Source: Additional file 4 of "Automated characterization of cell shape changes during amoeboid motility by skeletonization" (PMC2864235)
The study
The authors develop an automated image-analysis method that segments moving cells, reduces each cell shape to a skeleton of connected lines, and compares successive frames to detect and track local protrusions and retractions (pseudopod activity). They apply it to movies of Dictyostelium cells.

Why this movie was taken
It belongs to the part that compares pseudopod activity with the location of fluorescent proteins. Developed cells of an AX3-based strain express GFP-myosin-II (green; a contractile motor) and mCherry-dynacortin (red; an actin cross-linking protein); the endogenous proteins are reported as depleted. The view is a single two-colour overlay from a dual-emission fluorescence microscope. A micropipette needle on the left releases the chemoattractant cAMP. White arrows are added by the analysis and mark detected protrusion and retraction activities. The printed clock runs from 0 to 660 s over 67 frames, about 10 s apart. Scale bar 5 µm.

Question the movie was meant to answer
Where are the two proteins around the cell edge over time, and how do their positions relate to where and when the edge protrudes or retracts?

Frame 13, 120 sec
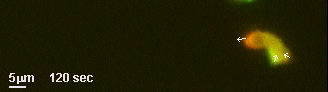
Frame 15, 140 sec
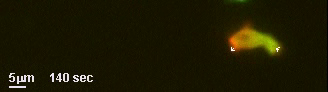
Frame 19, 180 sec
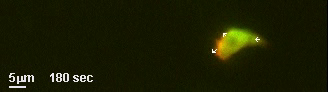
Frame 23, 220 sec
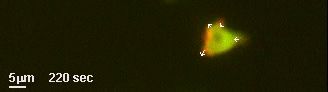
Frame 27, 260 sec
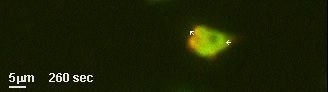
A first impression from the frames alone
Only some abandoned pseudopods gain a sharp myosin-II spot, always during a fast collapse and where dynacortin has just fallen. Seen: at 110, 330 and 450 s a local myosin-II spot appears on the collapsing lower pseudopod or the flank where it merges. Dynacortin at that site weakens and the tip withdraws about 2 µm in one 10 s interval. Other corners stall or shrink without a spot (250-260, 530-550, 640-660 s). Opposite changes at the two ends of the cell argue against global colour drift. Established: myosin-II favours retracting and lateral cortex. Inference: there may be two modes of dismantling, one contractile and one by passive network decay. Dynacortin loss may clear the cortex for myosin-II assembly, since at 440 s dynacortin is already weaker while myosin-II is not yet raised.

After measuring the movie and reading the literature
Motor protein gathers where losing pseudopods collapse fastest
In one crawling amoeba, all three abandoned side arms that were pulled in by 2-3 micrometres within ten seconds showed the contractile motor myosin-II concentrated at the collapsing site with little dynacortin there, which fits known behaviour of retracting pseudopods and does not show two separate ways of dismantling an arm.

What cannot be settled comes first. This is one cell sampled every ten seconds. It cannot show whether myosin pulls an abandoned arm in or is gathered by the pull, and a test for two kinds of retraction was undecided.

A Dictyostelium cell chasing attractant often extends two arms and must dismantle the loser. The first reader saw three abandoned lower arms gain a sharp myosin-II patch as they collapsed, and proposed a contractile route beside a passive one.

The patches are real in 3 of 3 events. Relative myosin at the tip rises from 0.60 to 1.03 (90-110 s), 0.57 to 1.28 (320-330 s) and 0.61 to 1.01 (440-450 s) while dynacortin falls or stays flat, so thickening alone does not explain them. At their peaks the green excess deep inside the edge exceeds all 60 frames outside the events, and the patches survive channel registration. A 12-pixel rear retraction shows no excess, though its tail is faint.

These are also the three deepest lateral collapses, 2.4-3 µm in ten seconds, and the three strongest myosin excesses at every segmentation threshold tried. But "patch versus none" is then inseparable from "fast versus slow". Retraction at 30-40 s is deep without a patch. Among 16-17 slower lateral retractions, 0-3 exceed the same level depending on threshold, including 240-250 s inside the reader's control period; some of that may be colour fringe. Without the three events the depth trend is unstable (rho 0.18-0.50). Neighbouring cells gave no clean replicate.

Dynacortin falling before myosin rises is visible in 1 of 3 events. At 440 s its drop is near earlier values, and it falls at 240-270 s and 570-610 s with no patch, so its loss is not sufficient.

The source paper's Figure 8 uses this cell and plots 2 of 3 patches, near 110 and 330 s, beside the retractions. Its statistics give longer retractions with more myosin and less dynacortin, but a high correlation between myosin and retraction in only 20% of 100 cells, so these three events are not a general rule. The nearest other paper already states that myosin-II acts at tips of retracting pseudopods. Aspirated lobes gather myosin while a front protein is absent, and myosin-dependent and independent rear retraction are both described.

What remains is a clear per-event example of mostly known biology. Discreteness and order need faster imaging of many cells.

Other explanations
1. Passive gathering of myosin, or recruitment to cortex stretched by the winning pseudopod (30%). For: in 2 of 3 events no spot before the collapse interval (log2 G:R -0.45, -0.33). Against simple compression: red does not rise with green. Not separable at 10 s.

2. Two discrete modes, contractile versus passive decay (10%). For: most slow lateral retractions lack an excess. Against: 0-3 of 16-17 slow ones exceed 0.6 and intermediates exist; one versus two components BIC 18.29 versus 17.68, undecided at n=20; speed and spot are confounded.

3. Dynacortin loss clears cortex for myosin (10%). For: 1 of 3 events shows the order, red 1.39 to 0.78 over 30 s with green flat (event 2). In event 1 both change together; event 3 is ambiguous. Against sufficiency: red falls 1.09 to 0.74 (240-270 s) and 1.00 to 0.65 (570-610 s) without a spot.

4. Artefact: flicker, arrows, channel offset or delay (under 5%). For: whole-cell G:R flickers; mean channel shift about 1 px and it correlates with cell velocity (r about 0.5), so a small motion-linked fringe is real. Against: spots survive per-frame registration and lie 4-7.5 px deep; frame 34 has no arrow at the spot; a 12-px rear retraction gives -0.19, though it involves a faint tail. Only global, not local, registration was tested.

Rivals 1-3 overlap with the main reading; percentages are judgements.

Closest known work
Nearest: PMC3192770 (opened). States that Dictyostelium myosin-II filaments act at tips of retracting pseudopods and drive local contraction, and proposes tension feedback. Differs: no dynacortin, no retraction speeds.

PMC2864235 (opened; source). Same cell and proteins, population statistics.

PMC6449030 (opened). Aspirated lobes retract while myosin-II accumulates and talin B, a front protein, is absent. Differs: imposed lobe, other protein.

PMC5863766 (opened). Rear retraction is myosin-dependent in repellent and independent of myosin motor contractility in attractant; two modes, but whole-cell rear.

PMC7265309 (opened). Lfc and myosin light chain go together in retracting areas of dendritic cells.

PMC7725310 (opened). Cortical actin/myosin inhibits second pseudopods; the passages read report no collapse spots.

Left as new: only the per-event pairing in one cell of largest lateral collapse, myosin excess and low dynacortin. No new mechanism.

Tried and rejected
Whole-cell flicker; arrow overlap; near-duplicate frames, none; rear retractions as movement control and depth against each colour; channel offset; dynacortin loss without a spot; mixture test, undecided; four segmentation thresholds and neighbouring cells.

Against the reading: rear retractions are not wholly free of excess (1 of 43-47 above 0.6); green maximum alone does not single out the spots (frames 32-33 reach 1.76-1.87 in the thick body); the slow-only trend changes with threshold; and retraction depth is unrelated to mean green across all 69 retractions. Literature searches: checks.

